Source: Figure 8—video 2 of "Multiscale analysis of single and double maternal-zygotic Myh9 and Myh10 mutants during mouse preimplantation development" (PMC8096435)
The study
The authors remove the non-muscle myosin II heavy chains MYH9 and MYH10 from mouse embryos, singly or together, and film development up to the blastocyst stage. They ask how actomyosin contractility and cell division relate to embryo shape, cell fate and formation of the fluid-filled lumen (blastocoel).

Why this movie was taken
It is a test that does not disrupt actomyosin. All blastomeres of an embryo were fused into one cell at the late morula stage, before lumen formation, using a Sendai virus (HVJ) envelope fusion kit. Left: control embryo. Right: fused single-celled embryo. The images are greyscale and appear to be transmitted light, with no fluorescent marker shown. Images were taken every 30 min, from around the fifth wave of cleavages onwards. The printed clock is in hours and runs from -6.5 to 7.0 h; zero is set by a reference event in the control embryo. Scale bar 20 µm.

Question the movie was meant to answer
Does an embryo reduced to a single cell accumulate fluid, and if so where, when and how fast compared with a control embryo?

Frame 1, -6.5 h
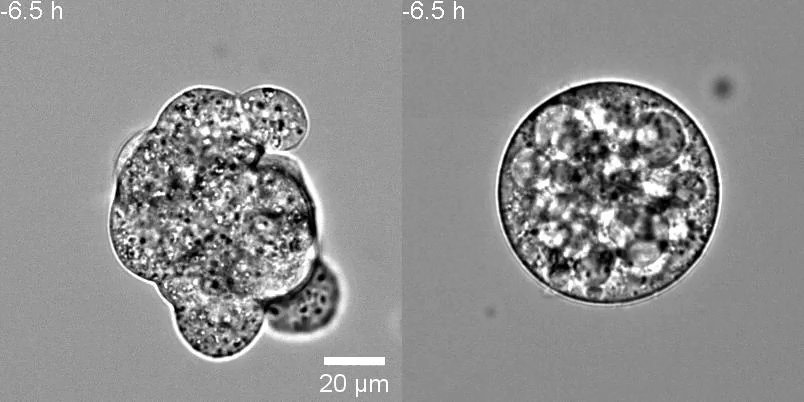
The control is a late morula without its zona. In such embryos, the outer cells form a polarised, tight-junction-sealed epithelium. They pump ions, water follows, and fluid collects between cells until one lumen, the blastocoel, wins out. Actomyosin contractility helps shape the cells, position them and guide the lumen.

Fusion removes all cell-cell boundaries, leaving no intercellular space to fill. If fluid still accumulates, the machinery for moving it must run in a single cell, independently of cell number and of contacts between cells, and the fluid would have to be stored in internal compartments.

Right now the control has no visible lumen. Its granular cells are packed into a compact mass, with several blastomeres still bulging out and rounded cells attached at its edge. The fused embryo has become a near-perfect sphere about 71 µm across, as expected when cortical tension acts on one continuous surface with no contacts to hold it in other shapes. Its cytoplasm is already crowded with rounded, smooth-edged compartments, the widest about 18 µm. The nuclei inherited from the fused blastomeres could look similar without a label, but mouse blastocyst nuclei average 0.69 pL, about 11 µm across (PMC4913252). The widest compartments are therefore probably fluid-filled vacuoles, unless nuclei have swollen or fused. Whether they swell will help distinguish these.

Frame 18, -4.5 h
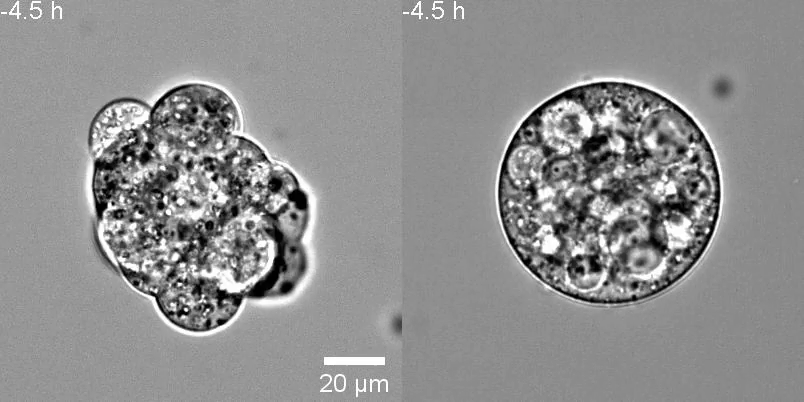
The control is still remodelling its cells rather than inflating. Surface blastomeres bulge and resettle within an hour or so, and two distinct rounded cells now sit side by side at one end of the mass. This timing fits mitotic rounding in the fifth cleavage wave, when cortical tension rises and a cell partly pulls away from its neighbours; other control embryos of this study bulge in the same way a few hours before their lumen opens. No division can be followed clearly here, and cell rearrangement or rotation of the embryo could contribute. No lumen is visible between the cells.

The fused embryo holds its diameter at 71 µm, so it has taken up little or no net fluid, although water could still move from cytoplasm into compartments without changing total volume. Several of its round compartments stay in place and become sharper without clearly swelling; a small focus shift could explain this. One of about 11 µm has a single dark, nucleolus-like body and is the right size for a nucleus. Those of 16-20 µm are too large for one ordinary nucleus, so they are more likely vacuoles, and the dark bodies over them may be cytoplasmic granules. Definite vacuole growth has not yet begun.

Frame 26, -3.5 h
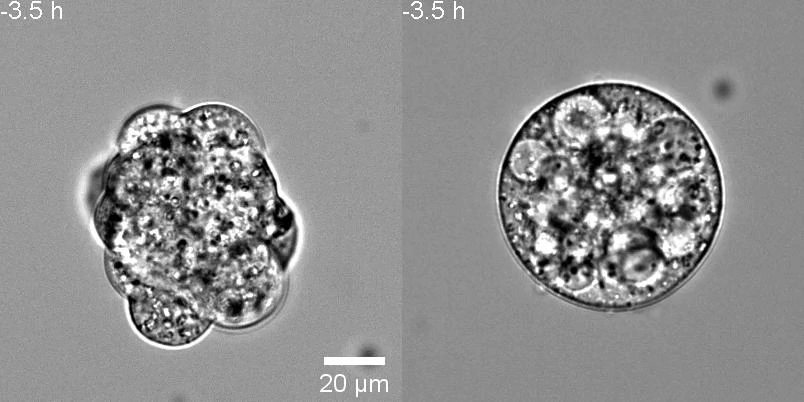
The control's blastomeres are being drawn back into the mass. The two cells that stood out as near-complete spheres flatten against their neighbours into broad, shallow caps, sinking over both half-hours, while the cells at the opposite end still bulge. Re-spreading after mitosis would look like this, with cortical tension falling and contacts widening, and so would continued compaction. Neither can be confirmed, because no division is resolved and the embryo also seems to turn. No lumen separates the cells.

The fused embryo is about 1% wider at 72 µm and just starting to lose its perfect roundness, so the change may be in shape rather than in water content. Its compartments diverge slightly: one beneath the cortex becomes smoother and clearer, and an overlapping pair gains a sharper rim, while a large one, about 20 µm wide and clearly outlined at -4.0 h, becomes overlaid by dark bodies and loses its outline. At that size it is more likely a vacuole than one nucleus. Early vacuole filling could explain the first two changes, but cytoplasmic movement or focus could explain all three. Definite inflation has not begun.

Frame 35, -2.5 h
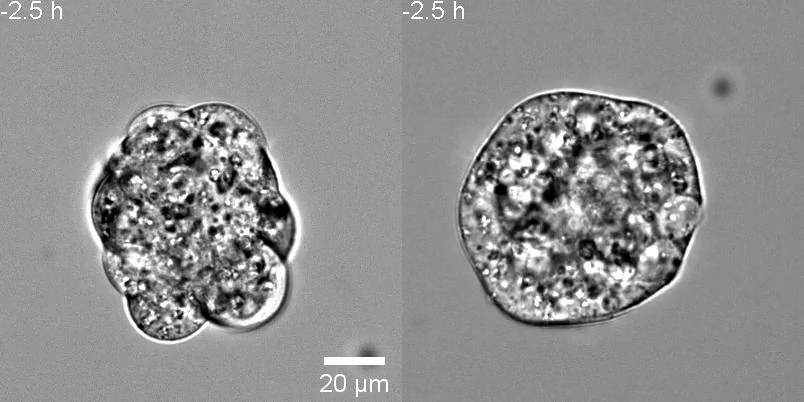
The fused embryo is now deforming rather than rounding. Its outline is faceted at -3.0 h and clearly angular by -2.5 h, with flattened stretches between blunt corners. A single cell under uniform cortical tension should stay spherical, so tension or stiffness has probably become uneven around the cortex, perhaps through local actomyosin contraction; spreading on the dish is an alternative. Its cross-section is also about 7% wider, but flattening could produce that without net fluid uptake.

Inside, several rounded compartments are still distinct at -3.0 h, including one of about 19 µm overlaid by some ten dark bodies, too large and too crowded for one ordinary nucleus. By -2.5 h most have given way to coarse granularity. Because this includes compartments that are probably vacuoles, cytoplasmic movement, turning of the embryo or focus explains it more simply than nuclear envelope breakdown, although mitotic entry is not excluded. One clear compartment, about 13 µm wide, presses against the cortex and bulges it slightly, but it cannot be traced back, so growth is unproven.

The control changes little: its blastomeres remain bulging and closely packed, with no lumen.

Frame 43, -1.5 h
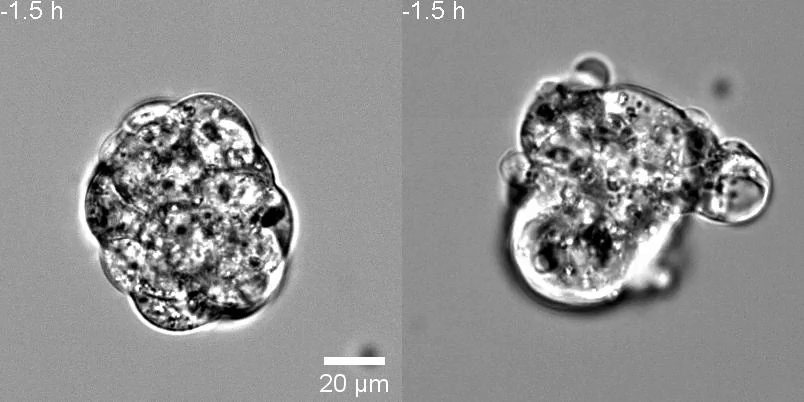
The fused embryo has moved from uneven tension to violent cortical contraction. At -2.0 h it is still one angular body, with a single protrusion starting at one edge. Half an hour later, deep indentations set off a broad lobe about 45 µm wide and a narrow-necked bud of about 24 µm, while blebs roughly 10 µm across stand out elsewhere. Blebs form where cytoplasmic pressure pushes out weakly attached membrane, so this favours actomyosin contraction over spreading on the dish. Several simultaneous indentations could be cytokinetic furrows attempted around many spindles; cortical instability or damage could look similar. Complete separation isn't shown.

Clear, smooth compartments of about 14-18 µm line the cortex at -2.0 h, so the vacuole-like bodies that were hard to see at -2.5 h were not lost. They say nothing about whether the nuclei have entered mitosis. One of about 13 µm occupies the bud by -1.5 h, but vacuole growth remains unproven.

The control becomes smoother as bulging blastomeres settle into the mass, consistent with compaction; it has no clear lumen.

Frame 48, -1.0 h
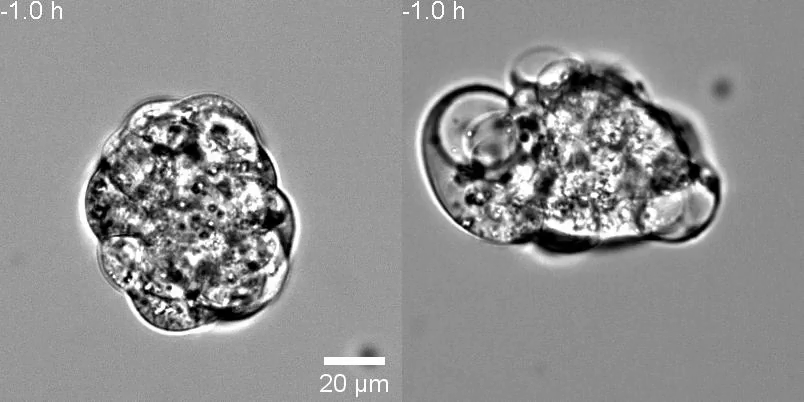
The fused embryo now holds the strongest sign so far of fluid storage inside a single cell. A clear, smooth-walled compartment about 28 µm across fills much of one end and pushes the cytoplasm into a thin rim. A second, about 17 µm wide, overlaps it, and others of roughly 12 µm occupy the opposite end. The widest compartments seen before the contraction were about 18-20 µm, so a single sphere would need about three times more volume. Filling, merging of smaller vacuoles, or a compartment that had been out of focus could provide this. The embryo has turned or reshaped too much to trace it back, and a large bleb overlying the cell remains possible.

Cortical contraction continues: the body is drawn out to about 100 µm and a broad, pale bleb stands at its edge. The deep indentations and narrow-necked bud are no longer visible, which weakens the idea of cytokinetic furrows, although rotation could hide them.

The control barely changes and has no clear lumen, so the fused cell's fluid compartments may be enlarging first.

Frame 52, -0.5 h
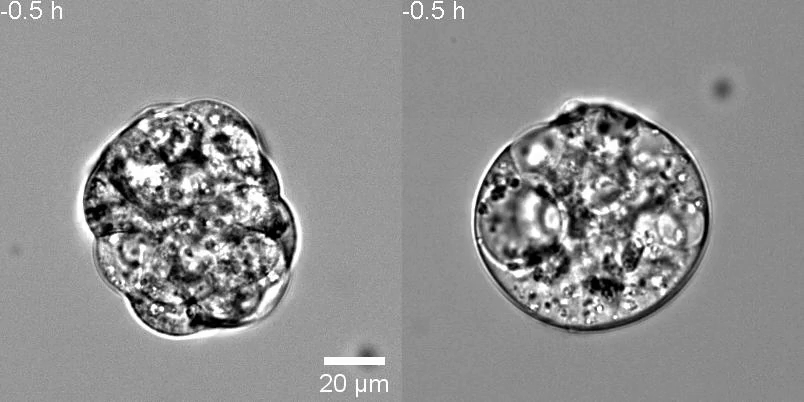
The fused embryo has ended its bout of violent contraction and rounded up as one intact cell. Within half an hour the elongated body becomes nearly spherical, and the large blebs are gone apart from a small bump at its edge. This recovery argues against lysis or lasting separation. A cortex that contracted and relaxed during an abortive division would behave this way, though no spindle or chromosomes are visible to confirm it.

The large compartment, roughly 28-32 µm across, remains on the same side, now wholly inside the cell outline against a thin cortical rim. That makes an internal vacuole more likely than an overlying bleb. Compartments of about 16 µm lie beside it and on the opposite side. The cell averages about 73 µm across, versus 71 µm at the start; if spherical, it holds only about 7% more volume, or roughly 14 pL. Net fluid uptake is therefore still small, and much of the fluid in the vacuoles may have been in the cell already.

The control remains compact, with no clear lumen.

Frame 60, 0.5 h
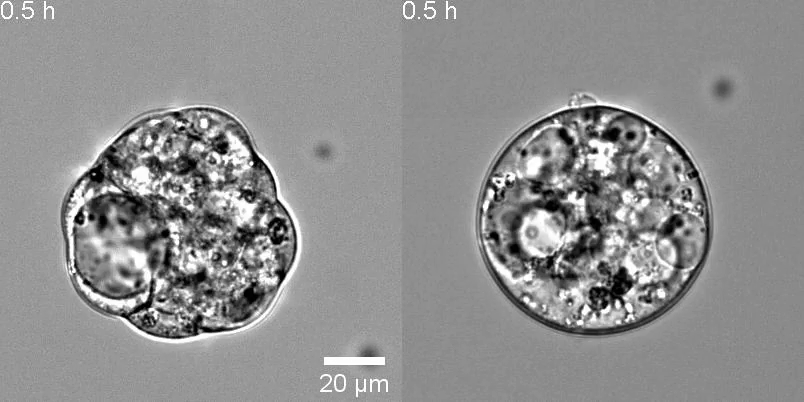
The control has begun opening its blastocoel. An eccentric cavity about 25 µm across appears at 0.0 h, matching the clock's zero, and reaches roughly 32 by 36 µm by 0.5 h, more than doubling in volume. The outer cell over it stretches into a thin rim and bulges outward, widening the embryo's cross-section by about 6%. Pumped ions drawing in water behind a tight-junction seal would do this; no pump or junction is seen here.

The fused cell has smoothed into a stable sphere, its small bump persisting only as a surface vesicle. It stays near 73 µm at 0.0 h, then widens by almost 1 µm, about 8 pL, so net uptake probably starts to show as the control's lumen opens. Its large compartment persists at 0.0 h, but by 0.5 h only a faint outline remains around a clear sphere of about 16 µm; collapse, division or a focus shift are all possible. A neighbour grows from about 15 to 19 µm. A large compartment thus preceded the control's lumen, but fluid remains dispersed among several vacuole-like compartments.

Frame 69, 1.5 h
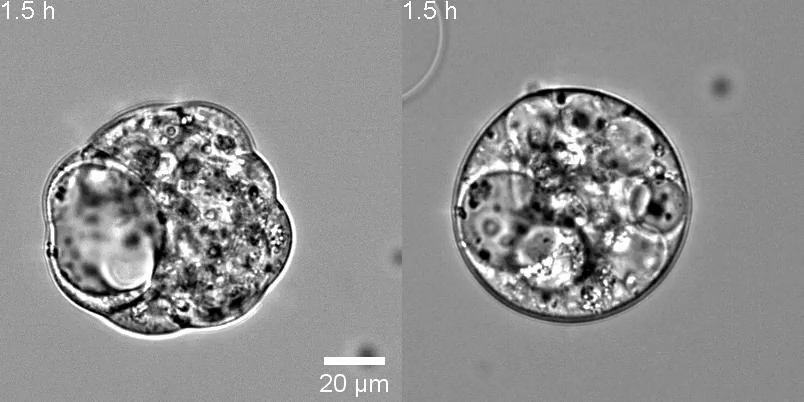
The control is inflating its blastocoel steadily: the cavity grows from about 31 by 35 to 36 by 42 µm, roughly 60% more volume in an hour. The overlying outer cells stay a thin, bulging rim, and the cavity shows no collapse, as expected if the epithelium is sealed and still pumping. The remaining cells stay packed on the opposite side, where the inner cell mass would form.

The fused cell still holds its fluid in many separate compartments. Its large one, about 25 by 32 µm, is clearly outlined again beneath the same stretch of cortex, so its fading at 0.5 h was more likely a focus or rotation effect than collapse. A neighbour about 23 µm wide, packed with granules, now overlaps it, perhaps enlarged from the earlier 16 µm sphere. Several others persist near the cortex at 15-18 µm without clear growth; one of about 12 µm with a dark, nucleolus-like body is the right size for a nucleus. The cell itself widens by 2%, from about 73.7 to 75.2 µm, roughly 12 pL in the hour. Water is therefore entering from outside while the control's lumen fills.

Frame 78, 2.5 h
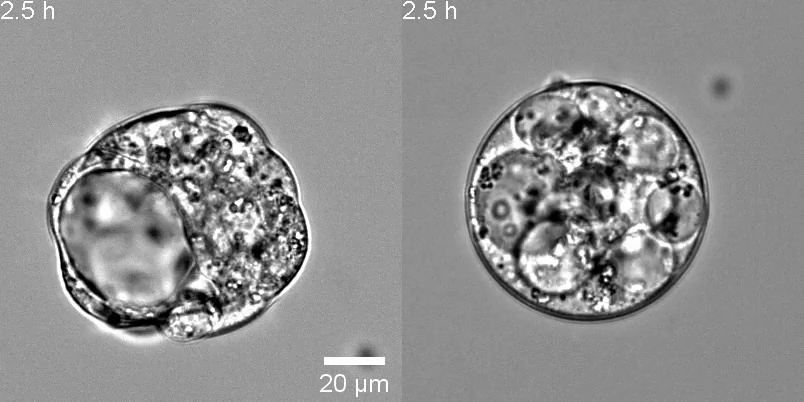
The fused cell now appears to be inflating several vacuoles in parallel. Compartments lining the cortex at about 15-18 µm grow to roughly 20-22 µm and gain sharper outlines while keeping their relative positions, so this is probably real growth, though focus may add to it. The largest also expands slightly, to about 29 by 33 µm, and stays well ahead, while its granule-filled neighbour remains near 23 µm. The cell widens by about 2%, to 77 µm, which is roughly 17 pL, so water is entering from outside and not only shifting from cytoplasm. Some growing compartments are overlaid by dark bodies, but similar ones overlie the control's blastocoel, which contains no nuclei, so these are probably out-of-focus granules.

The control instead concentrates its fluid in one blastocoel, which expands from about 36 by 42 to 43 by 48 µm, roughly 60% more volume. The outer cells smooth and thin over it as the embryo widens to about 85 µm. At its margin, a cleft seen at 2.0 h gives way to a rounded, granular body of about 16 µm, perhaps a cell rounding up or a cell or fragment being squeezed out; no division is visible.

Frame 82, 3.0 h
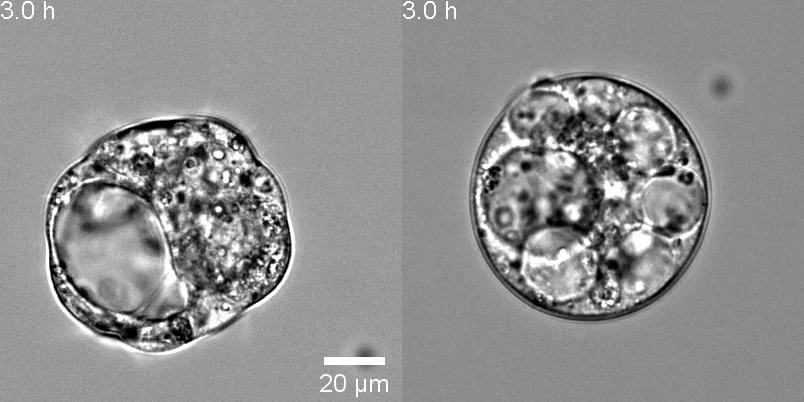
The control's blastocoel slips back slightly rather than inflating further. Its length holds near 45-50 µm, but its mid-width drops from about 44 to 38 µm, so its cross-section falls by about 9% while the embryo's falls by about 6%. A small leak or contraction of the outer epithelium could do this, but so could rotation, since the cell mass has rearranged. The outline stays taut, so this isn't a full collapse. The lumen now reaches into an angular pocket beside the inner cells, spanned by a thin strand, perhaps a cell edge or retained contact. The rounded granular body is no longer visible there; resettling or rotation could explain that.

The fused cell keeps its vacuoles separate. The largest now looks rounder, about 33 by 37 µm, up from 29 by 33 µm, while its neighbour and most others change by only 1-2 µm. Dark granules that overlapped one vacuole now mostly sit at its margin, leaving a clearer interior and favouring fluid over a nucleus. The cell averages about 77 µm across, only 0.3 µm more, so uptake in this half-hour is too small to separate from its slightly oval shape.

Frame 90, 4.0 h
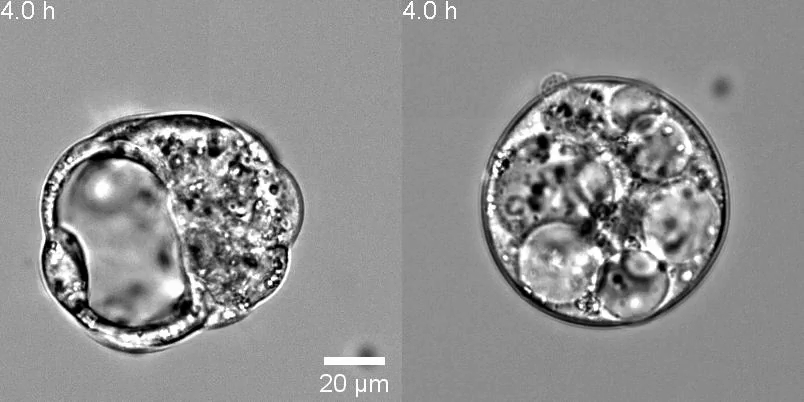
The control's epithelium is filling its blastocoel again, so the setback at 3.0 h was brief. The lumen lengthens from about 46 to 57 µm while its mid-width stays near 40 µm, and the embryo widens from about 80 to 87 µm. The angular pocket and its strand disappear, suggesting the lumen opened into that corner. Away from the inner cells, one outer cell thickens and then bulges inward as a lens about 26 by 13 µm. Mitotic rounding, a cell body bulging into the lumen or rotation could explain this; no division is visible.

The fused cell is taking up water while filling its compartments unevenly. One cortical vacuole grows from about 20 to 26 µm, roughly doubling in volume, with most of the gain by 3.5 h. Another reaches about 26 µm, while others barely change. The largest loses its inward-facing outline as granules and a smaller sphere overlap it; displacement, deformation, fragmentation or focus are possible. The cell widens by about 3%, from 77.2 to 79.8 µm, roughly 25 pL in the hour. That exceeds the gains of the two growing vacuoles, so redistribution inside the cell cannot be the whole source.

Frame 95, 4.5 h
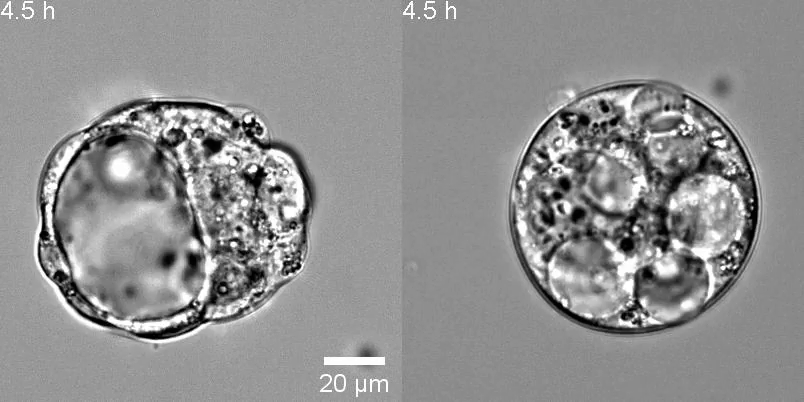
The control's epithelium keeps pumping into one lumen, which expands from about 57 by 40 to 61 by 45 µm as the embryo widens from roughly 86 to 90 µm. The outer cell that bulged inward as a lens is now a thin rim with only a small outward bump. Re-spreading after rounding, stretching by lumen pressure or rotation would all fit; no division is visible. On the inner-cell side, one surface cell now bulges out beside a notch holding a small granular body.

The fused cell still divides its fluid among separate vacuoles. The sphere that overlapped the former largest compartment now measures about 18-21 µm, up from 12-14 µm; swelling, fusion with a neighbour or a focus shift could explain this. The former largest compartment has no traceable outline, and dark granules occupy its place, so it may have fragmented or moved out of focus. Three cortical vacuoles hold near 24-27 µm. The cell widens only 0.4 µm, to about 80 µm, or roughly 4 pL, so uptake in this half-hour is small and redistribution between compartments is also plausible.

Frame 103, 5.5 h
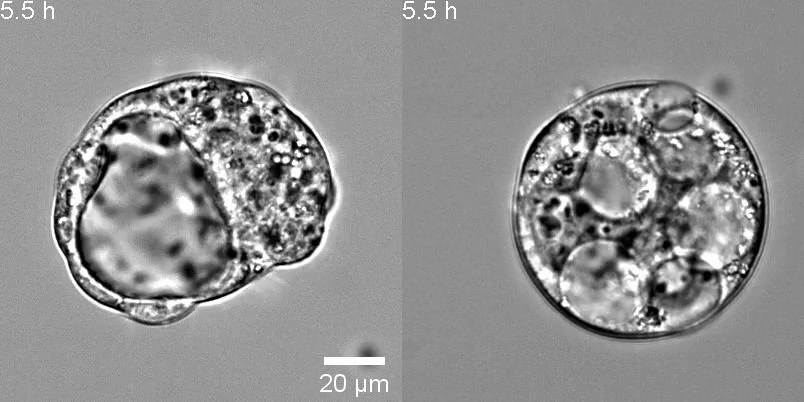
The fused cell keeps filling one interior compartment while its neighbours hold steady. The sphere near the former largest vacuole grows through both half-hours, from about 18-19 to 24-25 µm, roughly doubling in volume. Steady enlargement favours real swelling or fusion with small vacuoles over a focus shift alone. Three cortical vacuoles stay near 25-27 µm. The cell itself widens by about 2%, from 80 to 82 µm, roughly 20 pL, so water is still entering from outside. With no shared space, filling remains compartment by compartment.

The control's blastocoel enlarges clearly by 5.0 h, its cross-section rising about 20%, then partly deflates by 5.5 h. The lumen's cross-section falls by about a fifth and its outline changes from ovoid to pear-shaped, with a narrow end beside a thickened outer wall. The whole embryo's cross-section also falls by about 5%, so fluid has probably leaked out, although rotation may contribute. Local contraction or a rounding outer cell could have squeezed the lumen or loosened its seal. Another zona-free control in this study loses and refills its lumen in a similar way as outer cells thicken. Opposite the narrow end, an outer cell bulges outward as a lens about 24 µm long, with no division visible. The inner-cell side smooths as its surface bulge and notch disappear.

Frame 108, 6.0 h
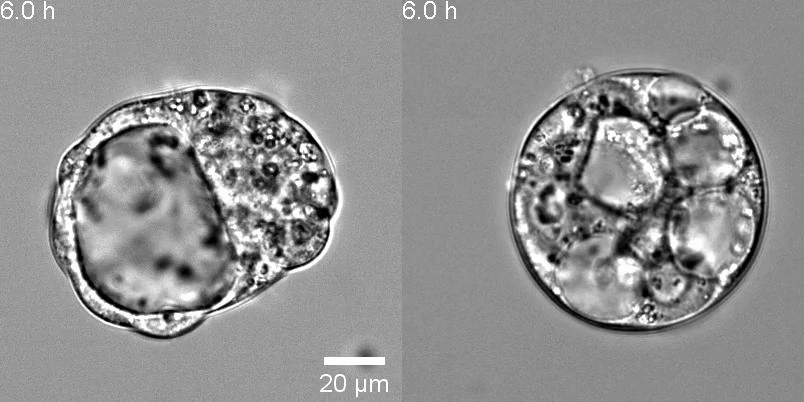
The fused cell's vacuoles now press against one another like bubbles in a foam. The interior vacuole grows from about 25 by 27 to 28 by 31 µm, roughly 45% more volume. It loses its round outline and gains flat sides and corners, as expected if swelling is resisted by neighbours and cytoplasm. A second near the cortex deepens to about 25 µm, while the one beside it stays near 28 µm. Cytoplasm between these two thins to a narrow strand, but they do not visibly merge. Sharper focus may exaggerate some of this. A sphere of about 13 µm with two nucleolus-like bodies remains small, so it is probably a nucleus. The cell widens by about 1 µm, to 83 µm, or roughly 11 pL, so water taken up from outside is feeding at least part of the swelling.

The control's blastocoel loses its narrow end and refills into a smoother oval, about 53 by 62 µm, as the embryo widens to about 94 µm. The earlier deflation and pear shape were therefore temporary. The bulging outer cell persists but flattens partly into the wall.

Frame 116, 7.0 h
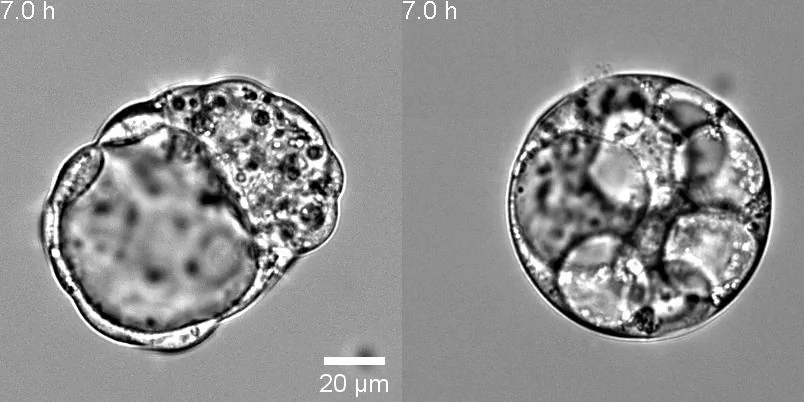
The fused cell ends the movie holding its fluid in several separate vacuoles, while the control has put it into one lumen. A thin-walled sphere about 42-46 µm across now lies beneath the cortex where granules dominated at 6.0 h, overlapping the interior vacuole; it is visible by 6.5 h and its rim is clear by 7.0 h. Such abrupt appearance favours a shift in focal plane or vacuole position over sudden filling. It is probably the former largest vacuole, which makes my earlier suggestion of fragmentation less likely, and it now holds several times the volume of any neighbour. Neighbours remain near 25-30 µm, with no visible merging. The cell is about 85 µm wide, versus 71 µm at the start: roughly 70% more volume if spherical. It has widened through nearly every half-hour since the control's lumen opened, so net water uptake is well supported.

The control's blastocoel expands from about 53 by 62 to 64 by 67 µm. Beside it, the outer wall thickens, then resolves into two plump cells with a notch between them. Daughters of a division or contracting neighbours would fit; no division is visible.

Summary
Outer cells of a mouse embryo normally seal an epithelium and pump ions inward; water follows and collects between cells. Fusing the blastomeres removes that intercellular space, so transported fluid would have to go into internal compartments.

The control's blastomeres bulged, resettled and packed together until -0.5 h. One eccentric blastocoel opened at 0.0 h and reached about 64 by 67 µm by 7.0 h, with a slight setback at 3.0 h and a partial deflation at 5.5 h, while the outer cells stretched thin and the remaining cells stayed to one side.

The fused cell began as a 71 µm sphere already holding rounded compartments up to about 18 µm, some smaller ones probably nuclei. It became angular by -2.5 h, contracted and blebbed violently around -1.5 h, then rounded up by -0.5 h. A clear compartment about 28 µm across was visible at -1.0 h. From 1.5 h several vacuole-like compartments enlarged separately, pressing together by 6.0 h. The cell stayed near 73 µm until 0.0 h, then widened almost steadily to 85 µm, ending with about 70% more volume than at the start if spherical.

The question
Yes, the fused cell accumulates fluid, and this movie shows it clearly for one embryo: compare -6.5, 1.5, 4.0 and 7.0 h. The fluid is stored in several vacuole-like compartments inside the cell, many beneath the cortex, instead of one lumen.

Timing is answered partly. Whole-cell swelling becomes clear between 0.0 and 0.5 h, just as the control's lumen opens. A large compartment at -1.0 h slightly precedes that lumen, but small ones existed from the start and contraction obscures their onset.

Rate is also partial. Assuming simple shapes, the fused cell gained roughly 130 pL over the movie, about 120 pL of it after 0 h, or about 17 pL per hour; the control's blastocoel gained about 120-145 pL in those seven hours, or 17-21 pL per hour. The rates are therefore comparable, but one focal plane, one embryo pair and unlabelled nuclei limit precision.

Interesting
1. The fused cell contracts and blebs from about -2.0 to -1.0 h, then recovers intact and begins to swell. Many nuclei may have entered mitosis together and triggered abortive cytokinesis; damage after fusion could look similar. In this study's myosin-mutant single-celled embryo, a furrow also regresses before a vacuole appears about 2 h later, but without such blebbing. Confidence is low to moderate. Film labelled chromosomes, spindles and myosin, and block mitotic entry.

2. The vacuoles crowd like foam at 6.0-7.0 h without visible merging. One stays the largest, growing from about 28 to 42-46 µm, yet the others persist. In normal embryos, many small intercellular lumens resolve into one by exchanging fluid through the space between cells (PMC8445475). Closed membranes could prevent that here. However, the myosin-mutant single-celled embryo ends with one vacuole far larger than its many small ones, so being a single cell does not by itself force an even split. Confidence is moderate for persistence and low for the cause. Label membranes, follow dextran in 3D, photobleach single vacuoles, and stain them for basolateral proteins and the sodium-potassium pump.

3. The control's lumen loses about a fifth of its cross-section at 5.5 h beside a thickened outer wall, then refills; outer cells also bulge at 4.0 and 7.0 h while it stays inflated. Another zona-free control in the study deflates and recovers with thickened outer cells. Rounding for mitosis may sometimes loosen the seal; contraction or rotation could also explain this. Confidence is low. Image chromosomes and tight junctions while testing for dextran leakage.

